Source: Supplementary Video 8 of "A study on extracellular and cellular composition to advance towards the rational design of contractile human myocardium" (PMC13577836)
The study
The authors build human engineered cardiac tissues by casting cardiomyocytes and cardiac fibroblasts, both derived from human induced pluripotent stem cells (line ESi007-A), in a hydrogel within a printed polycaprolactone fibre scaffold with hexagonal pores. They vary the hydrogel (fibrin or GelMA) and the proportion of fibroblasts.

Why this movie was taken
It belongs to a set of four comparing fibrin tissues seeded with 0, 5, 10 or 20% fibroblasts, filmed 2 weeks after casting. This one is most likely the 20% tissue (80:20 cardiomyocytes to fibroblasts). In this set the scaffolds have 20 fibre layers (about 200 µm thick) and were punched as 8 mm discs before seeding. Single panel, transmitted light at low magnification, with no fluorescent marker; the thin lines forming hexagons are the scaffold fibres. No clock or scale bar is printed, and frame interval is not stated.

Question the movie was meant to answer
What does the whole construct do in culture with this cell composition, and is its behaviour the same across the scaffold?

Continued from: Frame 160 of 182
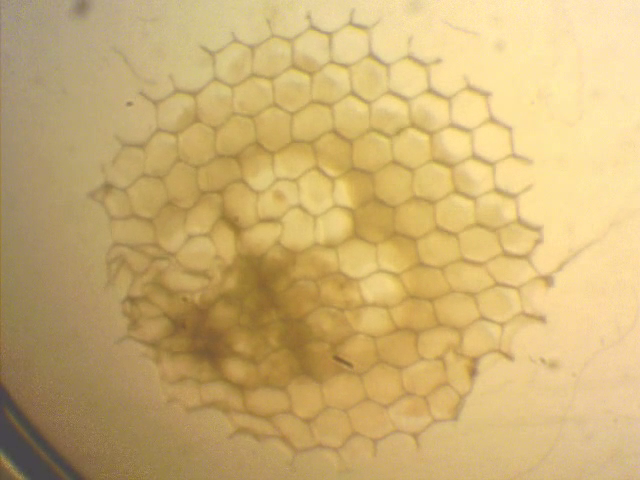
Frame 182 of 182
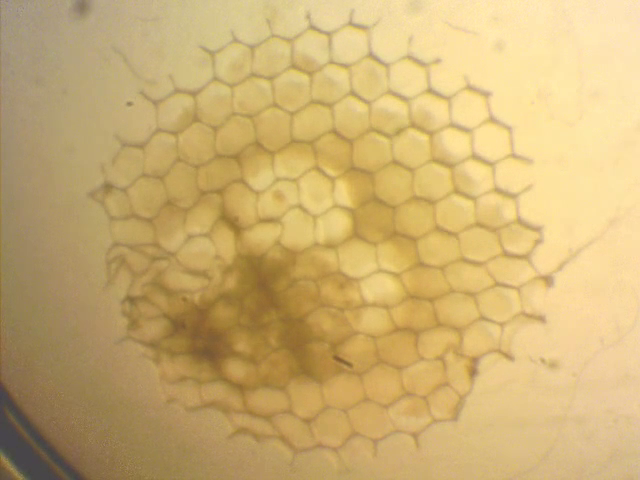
The tissue stays in diastole to the end of the movie: from frame 160 to frame 182 the flank's rim and pores, the pale central pores and the folded margin with its dense masses hold still within flicker. This rest has lasted about 26 frames since the pores reopened at frame 156. It is slightly shorter than the earlier pauses of 28 to 32 frames, so the missing fifth beat does not suggest failed pacemaking or conduction.

Across the movie, the construct is shortened four times and returns to an open form after each, with onsets at frames 36, 84 and 134. The compliant flank deforms most and the rest of the rim moves by a third as much or less. The compacted side stays crumpled yet shortens slightly and reversibly with each beat. All sides start and release together within the movie's coarse timing, so the cardiomyocytes are probably well coupled, while the mechanical response is not uniform. Each beat also left the sheet turned a little further clockwise, over 4° in all since the first rest, with no turning during rests. How much of the dense side's shortening is its own force, and how much comes from its neighbours, would need calcium or voltage imaging to decide.

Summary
Human iPSC-derived cardiomyocytes beat within fibrin, probably alongside fibroblasts. Their shortening bends the polycaprolactone fibres, and stored elastic energy probably helps reopen the pores as crossbridges detach. Cardiomyocyte calcium cycling and electrical coupling are known from other work and were not imaged here.

The tissue is shortened four times: already at frame 1, then deepest near frames 46, 92 and 146. Onsets at frames 36, 84 and 134 are 48 and 50 frames apart, each of these beats lasts 20 to 22 frames, and rests last about 28 to 32, so the rhythm is steady. The flank opposite the dense masses is drawn in by about three quarters of a pore; most of the remaining rim moves an eighth to a third of a pore. The crumpled, dense margin keeps its folds but shortens by up to about a tenth in each beat and recovers.

The resting sheet regains its size but not its position: it turns clockwise by 1 to 2° with each of the last three beats, over 4° in all.

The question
The construct beats spontaneously and slowly relative to its contraction time. Its timing is alike everywhere the movie can resolve: flank, opposite rim and folded margin start inward in the same pictures (frames 36, 84 and 134) and release together. The amount of deformation is not alike: pores on the compliant flank become squeezed (frames 1, 46, 92 and 146), pale central pores shrink by 7 to 9%, and the central dense mass by only about 3%.

Passive pulling prevents us from mapping where force arises. With no frame interval or scale, rate is unknown. The three other movies opened from this paper also show beating tissues, with differing shapes and rhythms, so beating itself is not special to this one. With one construct of uncertain composition, the pattern cannot be linked to 20% fibroblasts. In other engineered tissues, adding primary human cardiac fibroblasts increased compaction, and 15% brought faster, ectopic beating with little diastolic rest (PMC7381987); this tissue shows compaction but long, regular rests.

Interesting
1. The sheet turns only around beats and holds still during rests, while dish marks stay fixed. It pivots near the dense masses, so uneven contraction and dish friction could ratchet it round. Two other constructs also turn clockwise from rest to rest, and a third turns the other way, which suggests a common mechanical effect. I am confident of the turn, less so of the cause. Blocking myosin or floating the tissue would test this.

2. The compacted side takes part in the beat. Points across the folded margin come closer in each contraction and separate again, so that side is not inert. Its own muscle probably contributes, but compression by neighbours is possible. Voltage or calcium imaging would decide.

3. One margin is permanently crumpled into dense masses. Local fibroblast traction could have compacted it, though uneven seeding or handling could too. I am sure it persists, unsure why. Time-lapse from casting, cell-type and collagen staining, and traction inhibition would help. The apparent steps in the flank's movement come from repeated pictures and need no biological cause.

